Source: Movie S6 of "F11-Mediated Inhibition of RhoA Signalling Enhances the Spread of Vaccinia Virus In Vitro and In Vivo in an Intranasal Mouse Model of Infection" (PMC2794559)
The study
The authors ask what the vaccinia virus protein F11, which can bind the host cell's RhoA, does during infection. They compare wild-type virus (Western Reserve, WR), a virus lacking F11 (ΔF11L) and a virus carrying F11-VK, a version of F11 with two residues changed to alanine that is deficient in RhoA binding.

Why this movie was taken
It is the F11-VK member of a set of three close-ups, one per virus, each taken from a 48-hour recording of a developing plaque. Confluent BS-C-1 cells (monkey kidney line) are filmed under agarose with a 5x objective, one image every 10 min. Left panel: phase image of the monolayer. Right panel: YFP-A3, a fluorescently tagged viral core protein made by the virus, shown in white; its signal marks infected cells. Time zero is when the first infected cell was detected, about 8 h after infection. Printed clock is hours:minutes, 00:00 to 11:59. No scale bar is given.

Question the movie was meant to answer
How do the YFP-A3 signal and the shape, contacts and positions of the cells change, if at all, over the first 12 hours with this virus?

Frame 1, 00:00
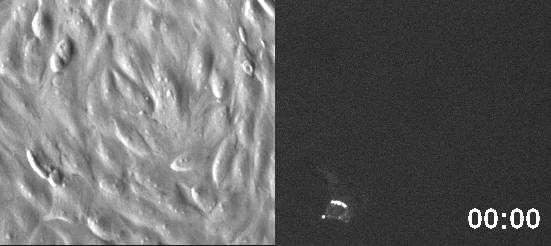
BS-C-1 kidney epithelial cells form a confluent sheet under agarose, held by cell-cell junctions, matrix adhesions and actomyosin tension, all of which depend partly on RhoA acting through effectors such as ROCK and mDia. Vaccinia replicates in cytoplasmic factories, and new virions travel on microtubules to the cell surface, then pass to neighbours. In earlier work with wild-type virus, F11 bound RhoA and blocked its signalling to these effectors, and infected cells contracted, loosened their contacts and migrated. F11-VK is deficient in RhoA binding, so this movie asks which of those changes still occur when that interaction is impaired.

Infection is now confined to essentially one cell, about 8 h in and so already making late proteins such as the core protein A3. YFP-A3 is concentrated in a bright bar across the cell, probably a factory or massed virions, while weaker signal traces the cell's border beyond it and a separate bright spot sits at one corner. A very faint patch just beyond the bar could be an extension of this cell or a neighbour beginning expression. The surrounding monolayer is intact: elongated cells lie closely packed in swirling alignment, with only a few rounded, and no gap has opened around the infected cell.

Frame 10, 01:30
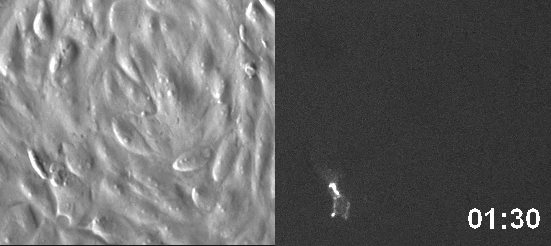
The infected cell is pulling in part of its border while its viral material rearranges, and infection has not visibly spread. One corner, marked by the YFP-A3 spot, moves inward gradually, and the adjoining edge tightens from a shallow to a deeper curve. An edge bowed between anchored points suggests that actomyosin tension is outpulling weakening adhesions. Poor RhoA binding need not prevent this: in HeLa cells, F11-VK virus caused contraction as well as wild type, through RhoC and ROCK rather than RhoA (PMC5425256). This movie does not measure either pathway.

The bright YFP-A3 mass swings from crosswise to lengthwise and shifts toward the opposite end, compacting as the weaker outline narrows. This probably reflects the cell's change of shape, perhaps with microtubule transport of virions. The faint signal beyond does not fade away; it stays joined to the bright end as that end moves toward it, so it is most simply this cell's own thin far end and not a neighbour starting expression. The sheet remains closely packed, with no clear gap and no migration away.

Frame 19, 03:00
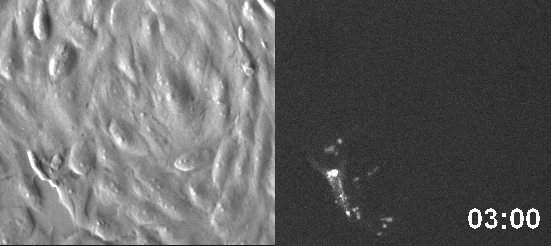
The infected cell has lost its hold on one side and collapsed into a narrow strip, while its neighbours begin making late viral protein. Its YFP-A3-marked corner swings inward fastest between 01:40 and 02:00, and the bowed edge becomes a straighter, ragged border, as expected if the anchor gave way and tension pulled the slack in. The smooth area widening beside it is probably bare substrate, though a very flat neighbour could look similar. The cell narrows further but does not migrate away. Retraction with F11-VK does not by itself show whether RhoA signalling persists.

Its YFP-A3 compacts at one end, with granules along the body. From about 02:19, separate patches appear in surrounding cells on several sides and brighten in place, favouring new factories over virions merely landing there. Because late expression lags entry by hours, virus had probably entered these cells well before the retraction. If their lag matched the first cell's 8 h, they were infected only about two hours after it, too early for its progeny, so either the inoculum reached several cells here or their lag is shorter. Beyond them the sheet remains closely packed.

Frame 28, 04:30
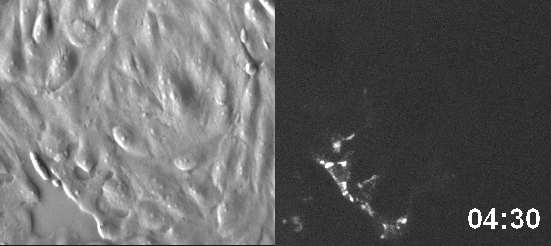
Infection is maturing in several cells, and the border facing the gap is loosening. The first infected cell holds its place and broadens at one end from a strip into a triangle, so its earlier collapse was not the start of rounding up or migration. Its compact YFP-A3 mass stretches into a bar by 03:30 and splits by about 04:20, while beads line the free edge. Virions and factories are probably being rearranged as the cell's tension and microtubules reorganise.

Neighbouring YFP-A3 patches brighten and lengthen into strands. From about 03:40 a very faint, diffuse haze also appears along elongated cells, or long processes, running from these patches into the packed sheet in two directions, and weaker signal appears across the gap by 04:20. These staggered onsets fit several cells infected at slightly different times.

The smooth area lengthens along the border as an adjacent cell draws back, supporting bare substrate. Nearby cells become rounder and more sharply outlined, notably from 03:59, suggesting local contraction and weaker contacts despite F11-VK's poor RhoA binding; other activities of F11 or other viral effects could contribute. Farther away, the sheet remains closely packed.

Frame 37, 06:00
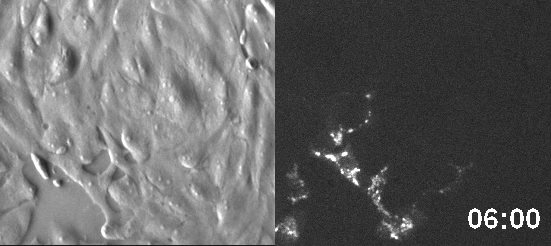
Infected cells are losing contact with one another while staying anchored where they are. Behind the first infected cell, a small pit present at 04:30 becomes a sharp-edged opening from about 05:00, and the cells around it remain joined by thin, stretched bridges. That pattern suggests cells shrinking back while residual junctions or adhesions still tether them. The large gap's border thins, but no cell body travels away. Weakened contacts therefore occur with F11-VK, without visible migration so far; which pathway weakens them is not shown.

Late gene expression keeps advancing. YFP-A3 brightens in two areas across the gap. The faint haze running into the still-packed sheet resolves into beads and a distant spot by 05:00–05:40, linked by a thin line to the granular cell at the gap's corner, so it could be an elongated neighbour or a long process of that cell. Elsewhere, clumps become granular and beads extend along a thin arc, probably virions assembling and dispersing. Two patches beside the first cell merge into one column, so some patches I assigned to separate neighbours may belong to one cell.

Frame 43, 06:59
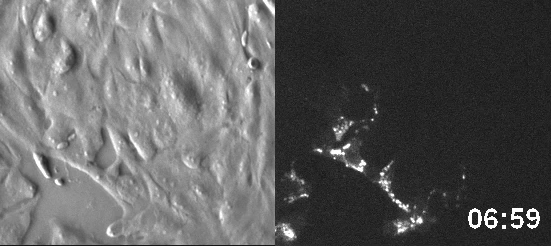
The infected cells along the gap are tightening into a taut, smooth cable-like margin while staying tethered end to end. Their border draws back steadily, enlarging the gap and bowing into a clean arc by 06:59. Small specks remain where the edge had been, perhaps retraction remnants, which strengthens the bare-substrate reading. This shape fits actomyosin tension pulling between surviving anchors, whichever Rho protein drives it; no Rho or myosin activity is measured here. The pit behind the first cell narrows into a slot rather than growing, so the openings there are remodelling, not steadily expanding.

In the first cell, YFP-A3 frames a dim, rounded area, probably the nucleus, and lines the gap-facing edge. A faint strand, from about 06:19, extends toward the neighbouring column, which thins into a beaded row as its cell narrows. The beaded signal inside the sheet breaks into scattered spots, probably virions dispersing. No cell body migrates away, and no clearly new infected cell appears.

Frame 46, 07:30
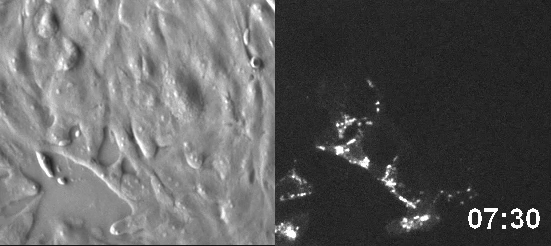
The cells along the gap keep pulling inward under tension while remaining tethered, and the changes are now slower. The margin draws back slightly further, mostly toward its lower corner, and straightens. The narrow slot behind the first infected cell persists without clearly widening, so the surviving bridges still carry the load. No cell body moves off: with F11-VK, retraction continues without visible migration.

Virus material is being redistributed inside these cells. In the beaded column, the thin strand pointing into the sheet shrinks to a short remnant by 07:20, while YFP-A3 gathers in the middle of the cell. Its other end becomes more distinct from the granular cell at the gap's corner, as expected if the two cells' contact is shrinking. Behind the first cell, clumped signal opens into grains around a dim area that overlies a small pit, so a second hole is probably starting there. The beads inside the sheet brighten and spread sideways, probably virion clusters moving on microtubules, though cell reshaping could contribute. No clearly new infected cell appears.

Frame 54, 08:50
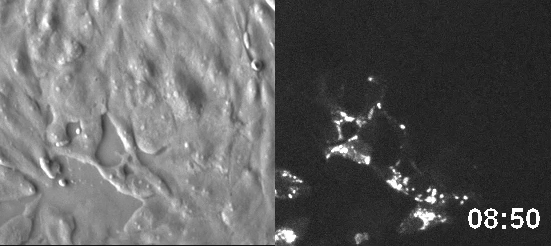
The infected cells are giving up more of their anchors, while cells on the far side begin to move into the space they left. The slot behind the first infected cell roughly doubles in area into a teardrop, while its flanking bridge thins but survives, and the small pit behind that cell becomes a clear hole framed by YFP-A3 grains. At the gap's lower corner, the granular cell draws its rounded lobe in over about an hour, fastest between 07:50 and 08:20; by 08:29 the lobe has flattened into a straighter edge, leaving a small fragment behind. That gradual course fits progressive loss of adhesion better than one sudden recoil. The first cell's far tip also shortens.

Across the gap, elongated cells with no detectable YFP-A3 push fronts forward by 08:29–08:50, as epithelial cells commonly do beside free space. A new YFP-A3 patch appears behind them at about 08:40, either fresh late expression or an infected cell entering view.

YFP-A3 otherwise follows the retracting shapes. A spot appears on the bridge around 07:50 and brightens, with faint signal tracing the bridge, probably virion clusters in thinned cytoplasm. Beads inside the sheet become fewer and larger, drawing toward the column.

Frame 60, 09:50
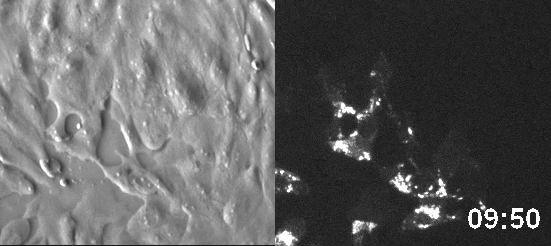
The infected cells keep losing contact in their existing weak spots, while cells across the gap advance and others begin late expression. Behind the first infected cell, the ragged pit rounds into a smooth hole, and a crescent opens on its other side. YFP-A3 along the thin wall between them goes from a continuous line to separate beads, as expected if cytoplasm is being drawn out under tension. The teardrop gap also lengthens and widens. Its flanking bridge tapers toward the column cell, with its bright virion spot still on the strand, but a flat film of cytoplasm still joins the two at 09:50.

Across the gap, a broad, very flat cell spreads into the cleared space from about 09:09, with faint YFP-A3 through its thin front and a bright patch behind that enlarges and shifts the same way. Beside it, elongated cells with no detectable YFP-A3 also push forward. Because both kinds advance, ordinary gap filling is a likely cause, and the movement is not evidence of virus-induced migration with F11-VK.

Inside the sheet, a faint, diffuse YFP-A3 haze emerges beside the column from about 09:09–09:19, probably a cell starting late expression. The column's beads gather along its border.

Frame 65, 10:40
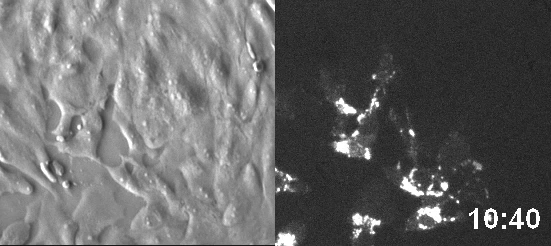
The openings are now changing unevenly: tension still pulls on the infected margin while cells opposite advance into the large gap and begin to cover it. A broad, smooth front there moves closer to the margin by 10:40, and the YFP-A3 patch behind it breaks into spreading clumps. Elongated cells with no detectable YFP-A3 extend into the gap beside it, so protrusion into free space does not require a cell already making late protein. Behind the first infected cell, the rounded hole becomes smaller instead of growing, so not every opening leads to lasting detachment.

The flanking bridge still reaches the column cell: faint YFP-A3 below its virion spot broadens along the flat film that joins them. Inside the column cell, virus material gathers, mostly by 10:19, into a cup around a dim, rounded area, probably the nucleus, as expected from transport along microtubules or cell reshaping.

Beside it, the hazy area gains a patch and beads from about 10:00, supporting new late expression there. Beyond, the sheet stays packed.

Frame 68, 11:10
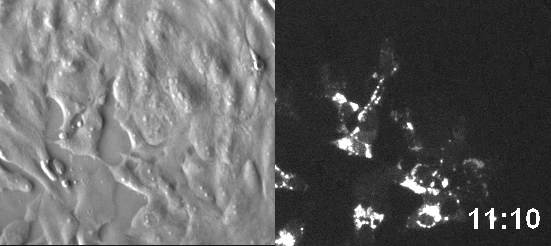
The flat infected cell on the far side of the large gap has crossed it, and by 11:10 its front lies against the infected margin it had been approaching, dividing the gap. The YFP-A3 clumps behind the front shift the same way and spread apart, with faint signal through the thin cytoplasm ahead of them. Signal moving with the front favours displacement of the cell body as well as edge spreading. Cells without detectable YFP-A3 advance alongside, so this is probably gap closure and need not be virus-induced migration.

On the infected side, tension keeps redistributing the openings. Behind the first cell, the hole narrows toward a slot while the neighbouring crescent enlarges. YFP-A3 along the nearby strands separates into single-file beads, as expected if virion clusters lie in thinning cytoplasm. On the teardrop's flanking bridge, signal collects into a short bar, and by 11:10 a small slit opens in the flat film between it and the column cell, so that contact is parting from within.

In the cell at the gap's lower corner, virus material extends from a cap toward a ring around a dim, round area, probably the nucleus. No clearly new infected cell appears.

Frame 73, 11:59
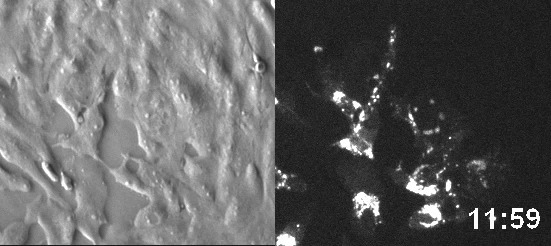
The infected cells keep drawing apart as late expression appears deeper in the sheet. The flanking bridge separates from the column cell by 11:30, after which the teardrop gap extends through the break and widens as the flanking cell withdraws; a new pit opens farther inside. Behind the first cell, the thin wall between hole and crescent shifts inward and has folded into the cell body by 11:49, probably after a tether fails. The hole shrinks to a small pit but does not fully close.

A YFP-A3 patch emerges at 11:30–11:39 inside the sheet and brightens in place. A row of spots borders a rounded cell beside the teardrop, and the column's beads reach farther up. These probably mix new late expression with virion transport.

Across the gap, the flat cell's YFP-A3 clumps advance toward the first cell and gather into an arch, probably around the nucleus, while its thin front stays against the infected margin. Its body has therefore moved about one cell length since about 09:00, alongside cells with no detectable signal. Over twelve hours, then, this virus spreads, infected cells retract and lose contacts while mostly staying tethered, and neighbours refill much of the gap.

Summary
Vaccinia makes its core protein late in infection, so YFP-A3 reports cells already assembling virus. Infection was first detected in essentially one BS-C-1 cell within a packed sheet (00:00). Between 01:40 and 02:00 one corner of that cell pulled in, probably as adhesions failed under actomyosin tension, and bare substrate opened beside it. Neighbours became detectable from about 02:19, too soon to have been infected after the collapse. By 04:30 several cells were expressing late protein, and by 07:30 those along the gap formed a taut, tethered margin. Small openings behind them widened or shrank as tethers stretched and failed, one bridge parting by 11:30, while virus material moved between clumps, beads and perinuclear rings. From about 08:30 cells across the gap, some without detectable YFP-A3, spread into it. A flat infected cell crossed it and lay against the infected margin by 11:10. New late expression also appeared farther inside the sheet, but much of the sheet stayed packed.

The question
YFP-A3 signal clearly spreads from one cell to many and brightens (00:00, 04:30, 11:59). Cell shape and contacts also clearly change: infected cells narrow, retract and separate, leaving thin bridges (04:30, 07:30, 09:50). Positions change little: most infected cells stay near where they started, and the main exception moves about one cell length into the gap. The gap peaks at about 5.5% of the field near 08:00–09:00 and is then largely covered again. In the companion close-ups at the same scale, the wild-type gap, already open at time zero, grows from about 3% to a third of the field as many cells round up and separate; the ΔF11L gap reaches about 4%. In these single plaques, F11-VK therefore resembles ΔF11L far more than wild type, though it opens more bridges and slots between cells. A gap alone does not need F11. The movie does not show whether RhoA signalling persists.

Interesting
1. A flat infected cell spreads into the gap, its YFP-A3 moving with it (about 09:09–11:59), and neighbours with no detectable YFP-A3 do the same. I am fairly sure of both advances. Ordinary gap filling is the likelier cause, but late-protein signal misses early infection. Tracking cells beside scratch wounds with all three viruses, an early-gene reporter and a RhoA activity sensor would separate these.

2. Infected cells retract although F11-VK binds RhoA poorly. In HeLa cells, early F11-driven contraction uses RhoC and ROCK, needs no RhoA and is intact with F11-VK (PMC5425256), yet the large wild-type contraction is missing here. Perhaps plaque-scale contraction in a sheet also needs RhoA inhibition to loosen cells. Imaging myosin and adhesions in sheets, with and without ROCK inhibition or RhoC depletion, would test this.

3. Late expression appears inside the packed sheet (haze from about 03:40, a distinct patch at 11:30–11:39), so contact loss may not be needed for spread. I am sure of the onsets but not that the early haze is a separate cell. Other work shows virions being passed onward across cells that are infected but not yet producing virus (PMC3187608). An early-gene reporter with a virus unable to form actin tails, plus antibody against extracellular virus, would help.

